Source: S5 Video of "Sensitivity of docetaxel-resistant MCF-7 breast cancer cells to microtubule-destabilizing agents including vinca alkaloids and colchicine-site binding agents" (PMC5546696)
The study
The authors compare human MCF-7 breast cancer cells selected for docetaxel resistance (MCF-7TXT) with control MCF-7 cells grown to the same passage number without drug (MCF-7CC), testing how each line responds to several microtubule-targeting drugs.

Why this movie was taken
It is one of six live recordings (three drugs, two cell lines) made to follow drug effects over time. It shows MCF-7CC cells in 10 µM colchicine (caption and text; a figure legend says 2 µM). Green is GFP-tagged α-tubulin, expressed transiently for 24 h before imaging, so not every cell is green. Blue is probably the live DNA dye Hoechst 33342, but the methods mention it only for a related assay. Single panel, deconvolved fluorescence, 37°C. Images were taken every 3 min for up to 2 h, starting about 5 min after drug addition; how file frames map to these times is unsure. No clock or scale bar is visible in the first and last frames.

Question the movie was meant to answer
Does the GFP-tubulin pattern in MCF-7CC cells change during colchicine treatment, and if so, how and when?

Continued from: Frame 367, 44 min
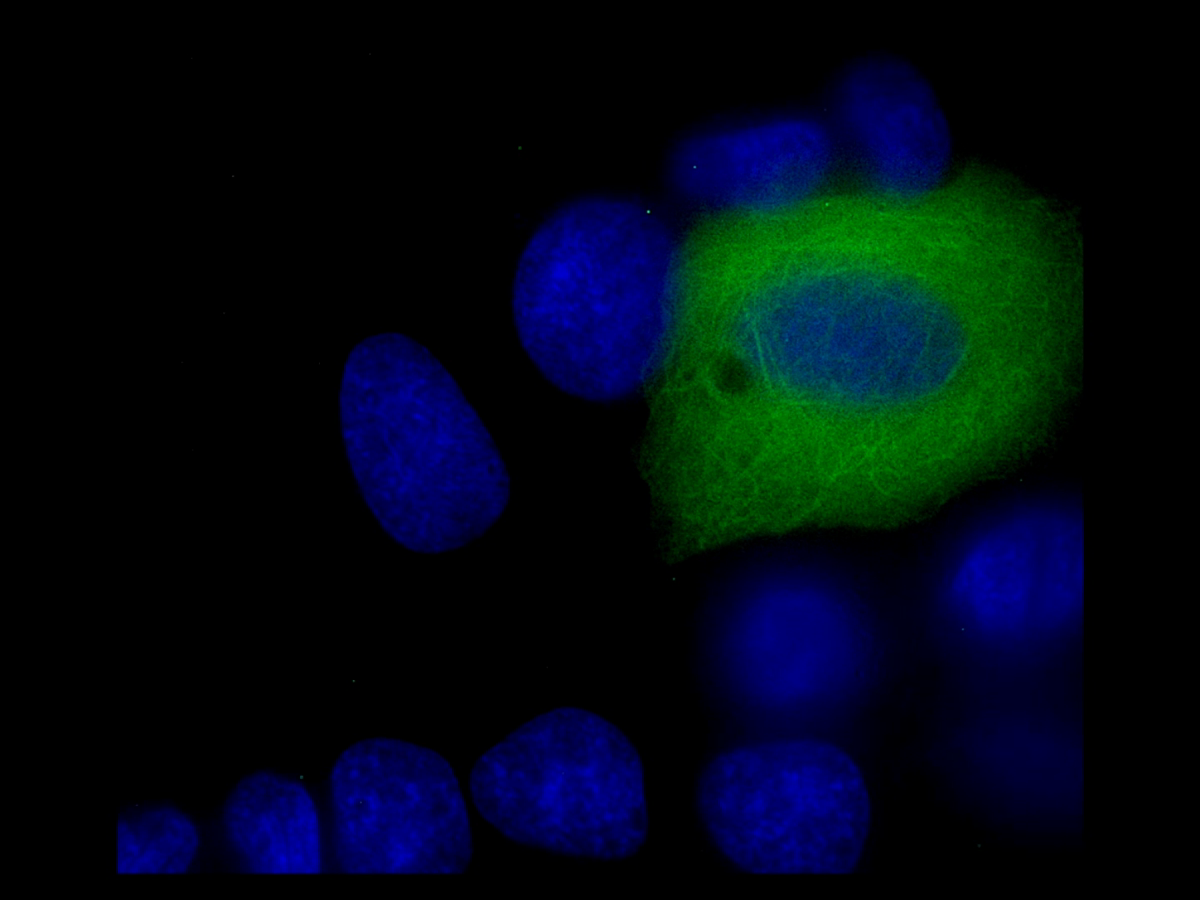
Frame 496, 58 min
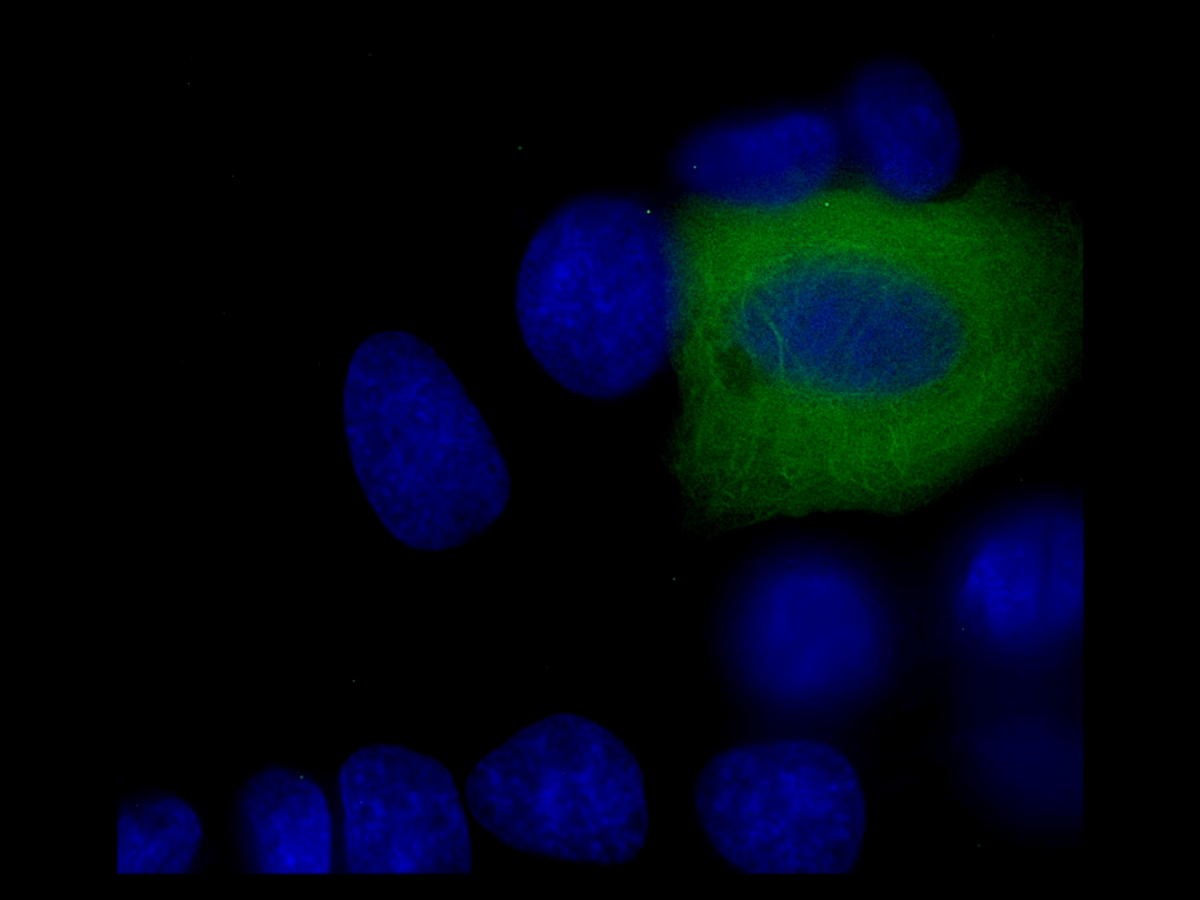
The GFP-tubulin cell continues to draw in, and its long-lived microtubules bend instead of disappearing. The tapered extension and the margin below the large round neighbour withdraw steadily, and the lower edge, which had moved outward by 44 minutes, now retreats too. This looks more like net contraction of the visible outline than the earlier reshaping, as expected if cortical tension outweighs microtubule support, though neither is measured. The blurred nucleus beneath follows that edge while the round neighbour hardly moves, so coupling between cells remains possible.

Between nucleus and vacuole, the straight parallel strands tilt together from about 47 minutes and merge into one bowed strand by 58, probably a stable bundle buckled by the retracting cytoplasm or bent by motors. Filaments in the extension are short, sparse and wavy against diffuse tubulin, suggesting some polymer loss. Dimming GFP, probably bleaching, and focus changes limit that reading: oblique strands become clearer over the nucleus as the vacuole's outline blurs. Visible nuclei stay in interphase.

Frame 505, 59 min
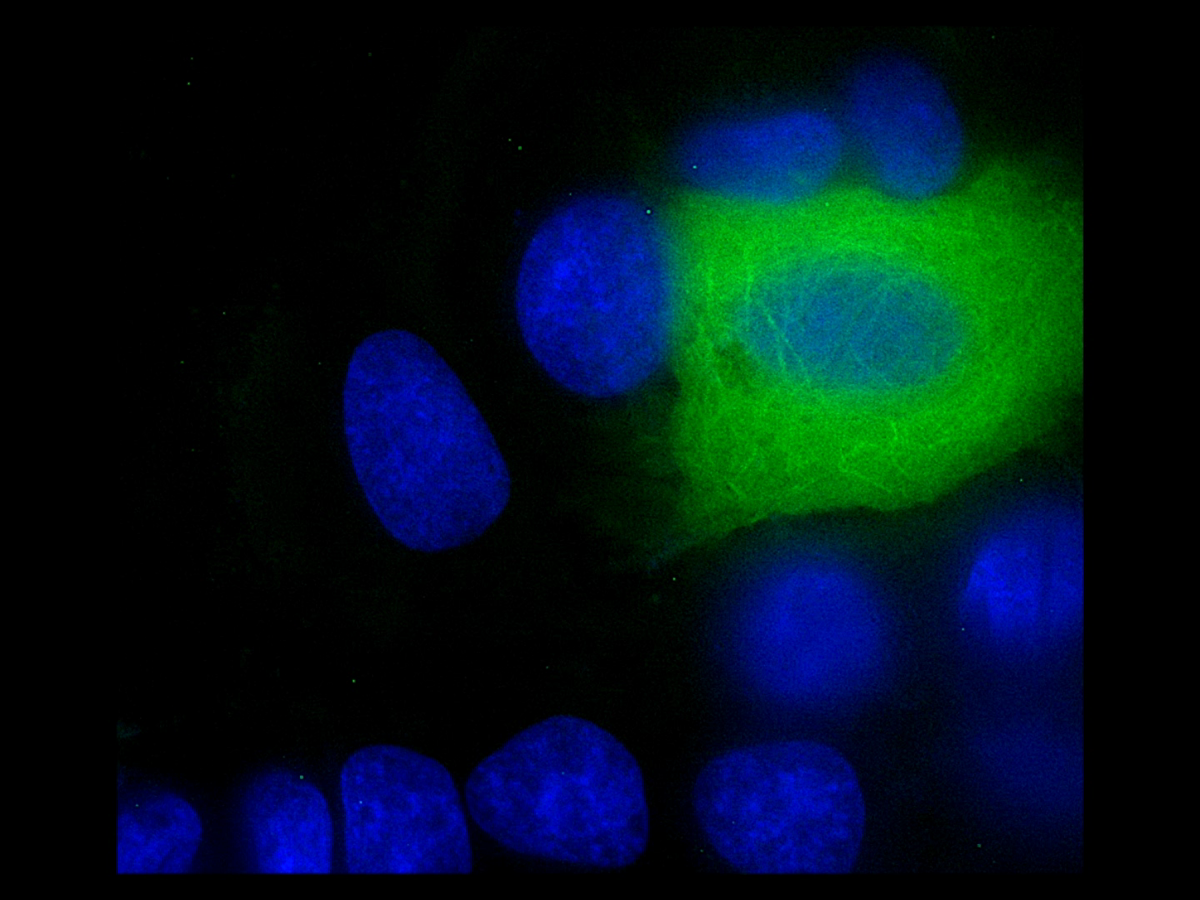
The GFP-tubulin cell still holds discrete microtubules at about an hour, and nothing points to a sudden release of dimer. Its GFP signal, the DNA signal and the background all brighten at once, as they would if the display's black level dropped and uncovered haze hidden a minute earlier. Allowing for that, filaments stand out from their surroundings about as well as before, so the hazier cytoplasm isn't new depolymerisation or a measure of free dimer.

The bowed strand beside the vacuole now appears as two or more straighter strands diverging over the nuclear margin. The bundle may have splayed or relaxed, but a small focus change could also separate filaments that overlapped. Below the nucleus, a few isolated, sharply bent filaments stand out, consistent with long-lived microtubules outlasting dynamic ones, though their stability isn't measured.

Faint GFP now shows beyond the extension's tip, probably thin cytoplasm or trailing fibres, or possibly a dim neighbour. Such faint material couldn't have been seen just before. The bright edge, though, lies almost where it did at 58 minutes when judged against the cell's own brightness, so the withdrawal of the bright extension was real and not just dimming. Visible nuclei remain in interphase and barely move.

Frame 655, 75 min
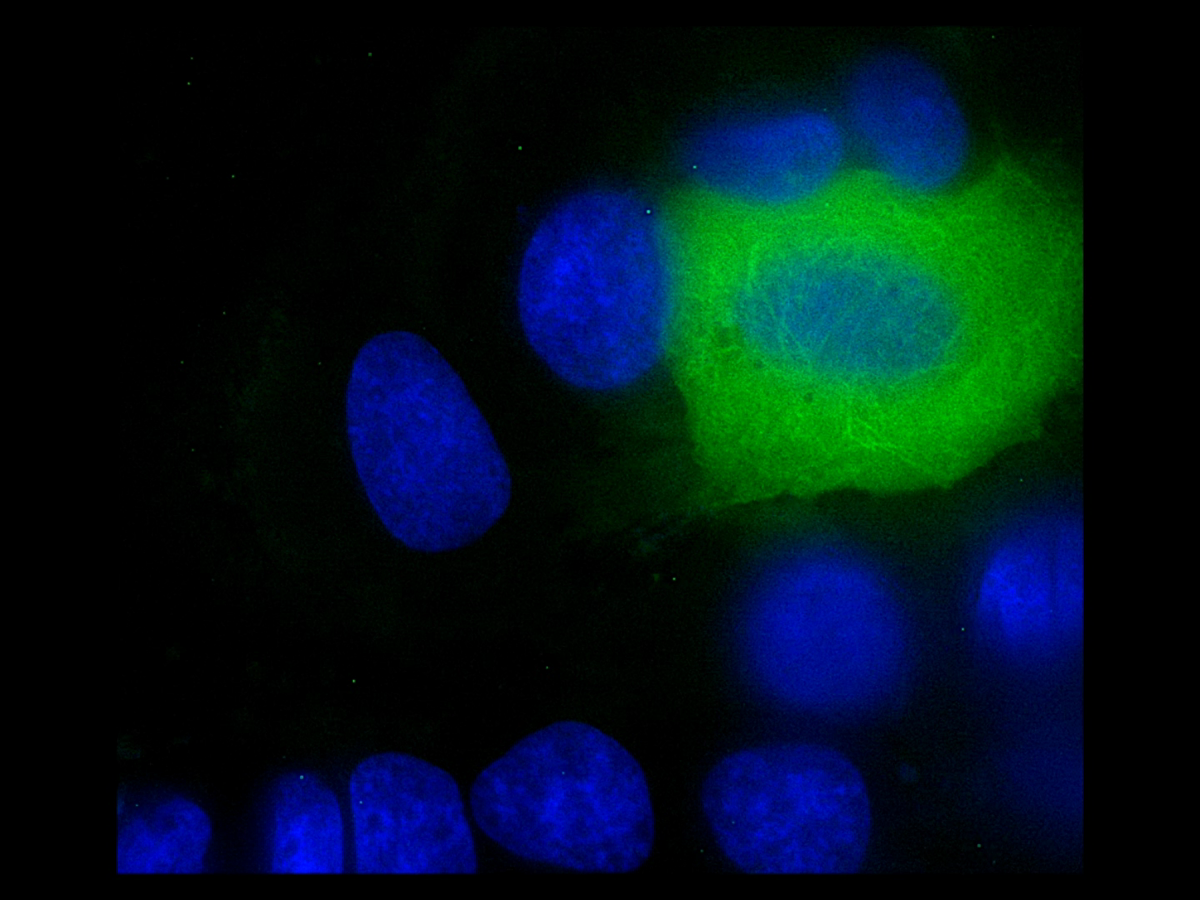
The GFP-tubulin cell is now shifting its body as well as retracting. Its lower margin withdraws gradually, its visible area falls by a few percent, and the edge on the extension side becomes sharply concave, but its nucleus also moves upward by about a tenth of its width and the margin near the two uppermost neighbours edges up too. The isolated nucleus barely moves, so field drift doesn't explain this. Detachment of the lower edge under cortical tension probably lets the cell recoil toward its remaining attachments while it contracts. Faint GFP outside the retreating margin may be thin cytoplasm left attached, a dim neighbour or out-of-focus material.

Microtubules persist within diffuse tubulin, with no further fall in filament contrast over this interval. Bent filaments below the nucleus fade around 67–70 minutes but reappear in similar places by 72, favouring focus over disassembly and regrowth. By 75, fine parallel strands cross the nucleus, while straight filaments reach the upper corner, probably aligned by tension there. Partial polymer loss therefore remains possible, but complete disassembly hasn't occurred. The tubulin-free compartment appears smaller, possibly through focus; visible nuclei remain in interphase.

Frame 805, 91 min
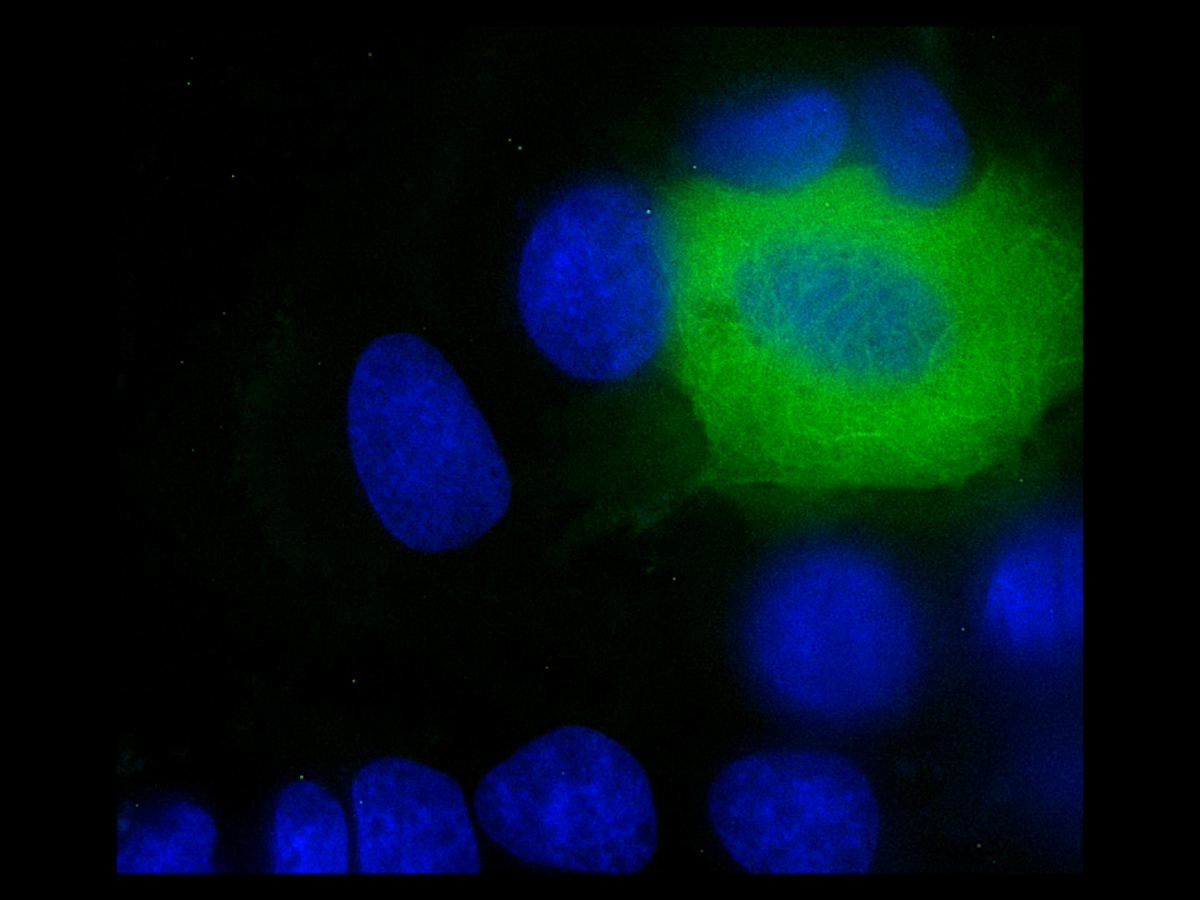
The GFP-tubulin cell still hasn't lost its microtubules at about an hour and a half; its surviving filaments are rearranging within diffuse tubulin. The sharply bent filaments below the nucleus gradually give way to flatter strands running along the lower margin by 91 minutes. As that margin smooths and pulls in slightly, retracting cytoplasm is probably turning long-lived microtubules parallel to it, though a focus change could reveal different ones. Strands still cross the nucleus, and filaments become visible along the edge facing the large round neighbour, so partial loss remains possible but not extensive disassembly. Small dark pockets now lie where the tubulin-free compartment was, possibly a shrunken or fragmented vacuole.

The nucleus turns by roughly 10°, probably as forces around it become uneven. The two uppermost nuclei now move in opposite directions, and the blurred nucleus slides sideways below the lower edge instead of following it, which weakens my suggestion that these neighbours are tightly coupled to the cell. Visible nuclei remain in interphase.

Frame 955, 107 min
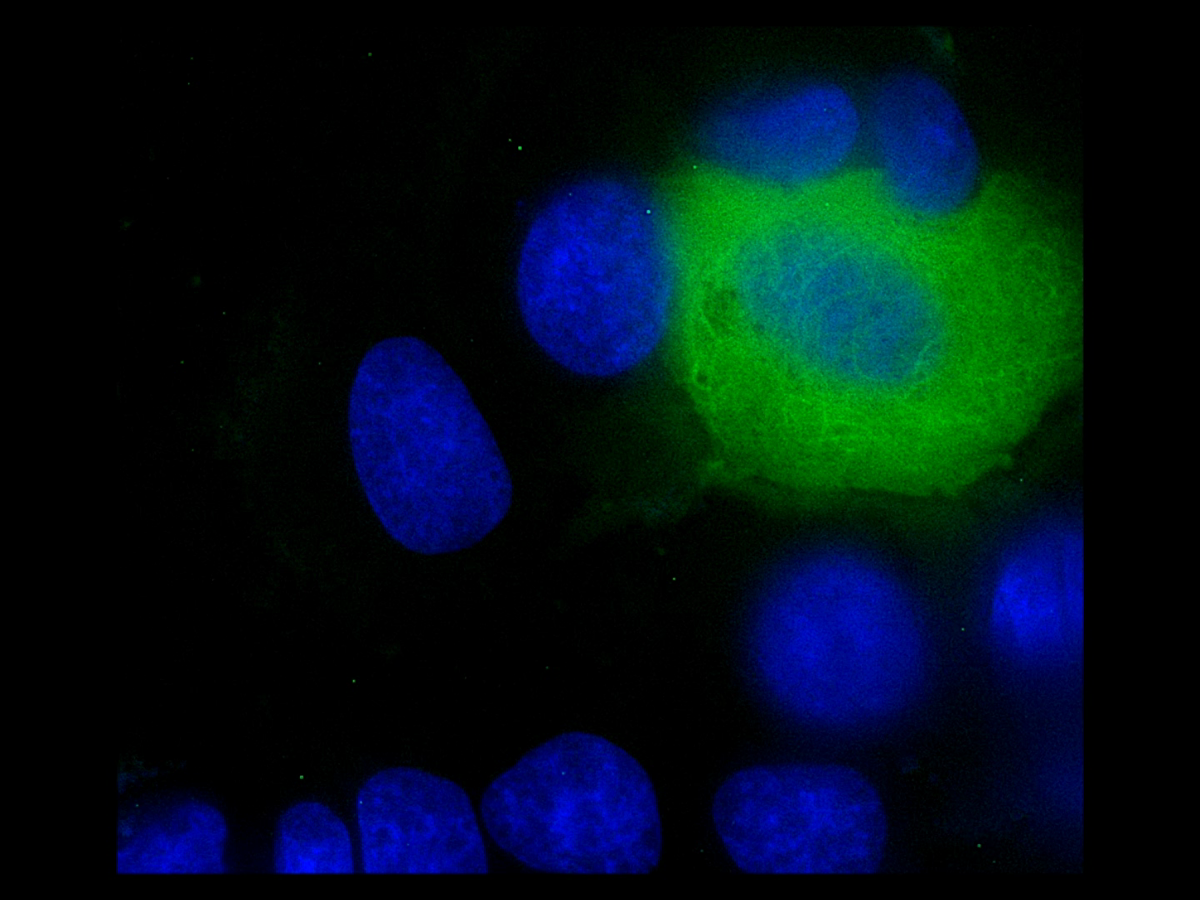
The GFP-tubulin cell largely stops pulling in along its lower margin, its nucleus keeps turning, and its surviving microtubules look increasingly curled. Parts of that margin creep slightly outward as it turns from smooth to ragged. A small knob forms at the corner opposite the former extension from about 99 minutes and persists, probably local protrusion or a retraction remnant. Cortical tension may therefore be easing or becoming uneven along the edge, so contraction isn't continuous. The nucleus rotates by roughly another 10°, which fits uneven pulling by the cortex or by the filaments around it, though no force is measured.

Fairly straight strands over the nucleus give way to arcs and loops by 107 minutes, and curled filaments appear near the far margin. Long-lived microtubules are probably buckling under motor or actomyosin forces, though nuclear rotation or a different focal level could contribute. Two filaments meeting at an angle below the nucleus sharpen around 99–104 minutes, then fade, so I can't call this disassembly. Polymer thus persists within diffuse tubulin.

The tubulin-free compartment looks rounder again, weakening my suggestion that the vacuole fragmented. Visible nuclei remain in interphase.

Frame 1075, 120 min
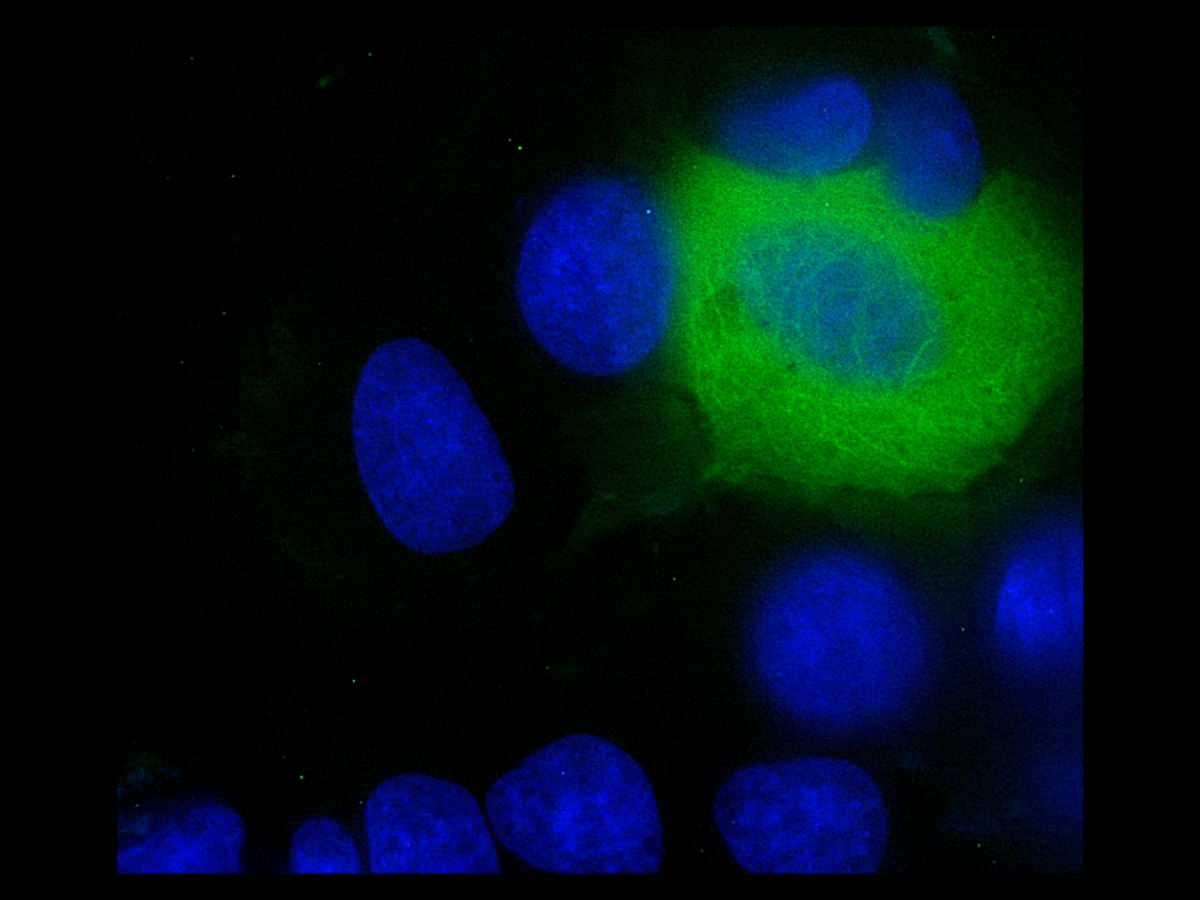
The GFP-tubulin cell still has distinct microtubules at about two hours, so colchicine hasn't disassembled its network completely. From about 111 minutes, the arcs and loops over the nucleus give way to longer, gently curved strands that run across it and persist to 120. Focus or repositioning probably explains this better than regrowth in colchicine, so I was too quick at 107 minutes to suggest progressive curling. Filaments look sparser amid diffuse tubulin than early on, as expected if dynamic microtubules are lost and stable ones survive, but focus, bleaching and the lack of untreated cells leave partial loss unproven.

The knob on the lower margin is resorbed between 114 and 118 minutes, and the ragged edge smooths, showing that the cortex can still remodel. The upper corner spreads slightly as the adjoining neighbour's nucleus moves away, perhaps into vacated space. Visible nuclei remain in interphase, so the movie doesn't test mitotic arrest.

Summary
Microtubules turn over by exchanging tubulin with a soluble pool. In other work, colchicine binds free dimers in a poorly reversible complex and holds them bent (PMC3916224), so dynamic microtubules should disappear first and stable ones last.

The one clearly GFP-tubulin-expressing MCF-7CC cell began with a dense array running into its tapered extension, around its nucleus and across it (5–8 min). Its margins then reshaped: corners drew in and a notch filled, while its visible area held nearly steady to about 40 min. Between about 16 and 28 min, filaments stood out less from the cytoplasm, then changed little to 120 min. A parallel bundle beside the nucleus bowed between 47 and 58 min.

From about 44 min the cell contracted, losing roughly a sixth of its visible area by 120 min. The bright extension was largely withdrawn by 75 min, when the nucleus and upper margin had also shifted, and the nucleus turned by over 20° between 75 and 120 min. The lower edge paused, became ragged and smoothed again (about 99–118 min). Reduced microtubule support or RhoA-driven contraction could explain this retraction, but neither was measured. Individual microtubules remained at 120 min, and visible nuclei stayed in interphase.

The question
The movie answers this partly. The GFP-tubulin pattern changes from dense filaments reaching the periphery (8 min) to fewer, often curved filaments amid diffuse tubulin, while the cell outline retracts. Filament contrast averaged over the cytoplasm falls by roughly 15–30% between about 16 and 28 min. Neighbouring chromatin stays sharp meanwhile, so a focal shift is unlikely, but the fall is uneven, strands over the nucleus show no lasting loss, and thickening of the cell could add haze. The hazier look from 59 min is a change of display black level, not further depolymerisation. Disassembly is incomplete, because filaments still cross the nucleus at 120 min. Partial, selective depolymerisation is the likeliest reading.

The study's other movies help a little. The docetaxel-resistant cell in colchicine loses its filaments more completely, whereas the MCF-7CC cells in docetaxel keep prominent filaments yet also draw in, so retraction alone doesn't report microtubule loss. Early focus shifts (7–8 min), display changes (8 and 59 min), probable bleaching, one assessable cell, inferred timing and no pre-drug or untreated control prevent firm attribution to colchicine.

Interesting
1. Strands over the nucleus persist through the 16–28 min thinning and remain clear at 75–120 min. They may be a stabilised perinuclear population, but thinner cytoplasm there also improves contrast. Confidence is low to moderate. Staining for acetylated and detyrosinated tubulin after drug, with z-stacks and untreated controls, would test this.

2. The cell retracts unevenly, with faint GFP beyond its bright edge (59–120 min), while its nucleus turns. Microtubule loss could release GEF-H1 and raise contractility, with lingering adhesions holding trailing cytoplasm; a dim neighbour could also give that signal. Taxanes release GEF-H1 too, without disassembling microtubules (PMC13751295), which could explain similar drawing-in under docetaxel. I'm confident of the retraction, not its cause. ROCK or myosin inhibition, GEF-H1 depletion and membrane and adhesion markers would help.

3. The tubulin-free compartment, sharply bordered by filaments at 8 min, becomes less distinct and apparently smaller by 75 min, with irregular dark patches at 120 min. A vacuole may be shrinking or losing its surrounding microtubules, but focus could explain this. Confidence is low. Volumetric imaging with endolysosomal and membrane dyes would test it.

